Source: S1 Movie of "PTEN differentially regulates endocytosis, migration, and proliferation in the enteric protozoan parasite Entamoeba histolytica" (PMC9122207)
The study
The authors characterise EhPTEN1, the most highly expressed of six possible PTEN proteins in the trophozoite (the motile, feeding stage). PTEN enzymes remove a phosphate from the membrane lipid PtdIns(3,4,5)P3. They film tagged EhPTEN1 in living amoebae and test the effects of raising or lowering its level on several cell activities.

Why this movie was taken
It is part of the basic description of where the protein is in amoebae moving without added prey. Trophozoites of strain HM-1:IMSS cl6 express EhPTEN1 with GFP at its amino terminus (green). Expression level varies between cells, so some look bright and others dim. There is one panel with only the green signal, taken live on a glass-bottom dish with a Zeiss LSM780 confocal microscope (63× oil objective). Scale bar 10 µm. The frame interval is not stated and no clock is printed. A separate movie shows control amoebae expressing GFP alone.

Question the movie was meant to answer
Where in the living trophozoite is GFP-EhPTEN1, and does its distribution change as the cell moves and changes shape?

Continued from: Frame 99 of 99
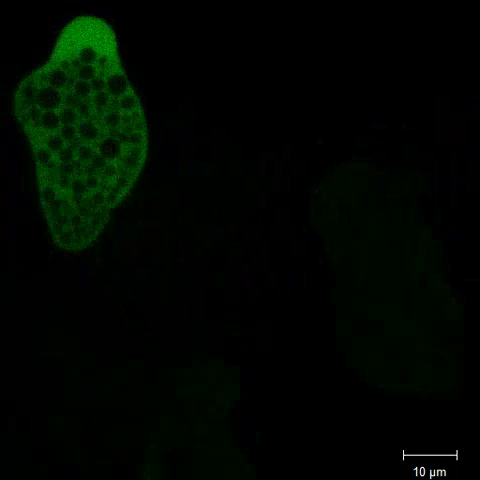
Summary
The Entamoeba trophozoite crawls by probable cortical contraction, which drives cytosol through yielding patches of cortex into bleb-like pseudopods. Pressure, actin and myosin were not labelled. Times are frame numbers because the interval is unstated.

A clear bulb appeared by frame 13 and became a broad pseudopod by 16. From 20 to 33 the cell advanced through successive blebs around one end, while large vacuoles and the rear moved forward more steadily. It turned by 37–40, and its folded rear smoothed by 44. A slower, vacuole-filled lobe formed by 57, and another outbreak followed by 62. Between 62 and 75 lips closed around unlabelled spaces at two sites, probably macropinocytosis. The cell reversed by 82, turned again by 88, and became a single column by 98–99.

GFP-EhPTEN1 filled the cytosol and was excluded from vacuoles. It repeatedly became strongest in clear new protrusions, then faded as vacuoles entered.

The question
GFP-EhPTEN1 is mainly cytosolic, and its distribution changes with movement. It is strongest in vacuole-poor pseudopods (frames 26, 40 and 99), and this enrichment relocates with each new front. The vacuole-packed lobe at 62 stays dim although it had advanced. There is no lasting rear enrichment like that of Dictyostelium PTEN: the tapered rear at 99 is dimmest, although a clear, folded rear was nearly as bright as the front bulb at 39–40. No sharp membrane rim is resolved, though a small or brief membrane pool could be missed.

The movie answers location and redistribution clearly at this resolution, but mechanism only partly. In the control movie GFP alone also brightens in clear blebs and lips. Its brightest marginal cytoplasm is typically about 1.4 times the clear interior, against about 1.5 for GFP-EhPTEN1. Vacuole exclusion, thickness and focus therefore explain most of the pattern. The small excess compares one cell of each, and this cell is more crowded with vacuoles, so active recruitment is not shown.

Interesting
1. Steady rear movement accompanies intermittent frontal bursts. From 20 to 34 the rear moved about 0.6–1.7 µm every step, while the foremost tip ranged from a 5 µm jump to a slight retreat. Contraction may be continuous while local cortical failure sets the timing and direction of protrusion. Moderately confident; image actin and myosin II with a membrane marker, at known frame intervals, and inhibit contractility.

2. Clear caps exclude vacuoles behind a sharp inner edge, then fill (20–24). Remnant cortex may act as a temporary sieve. Moderately confident in the sequence, less in the cause; co-image F-actin and an inert cytosolic dye, which would also correct EhPTEN1 brightness for accessible volume.

3. GFP-EhPTEN1 is present in lips that close around probable macropinosomes (62–75), whereas Dictyostelium PTEN is excluded from such cups [PMC6304743]. PtdIns(3,4,5)P3 probes label pseudopods and phagocytic cups in Entamoeba [PMC6563779], so EhPTEN1 could act there, but GFP alone fills similar lips just as brightly, so simple cytosolic filling is enough to explain the signal. Low confidence in a specific role; combine fluid dextran, a PtdIns(3,4,5)P3 sensor and three-dimensional imaging, with EhPTEN1-silenced and catalytically inactive controls.

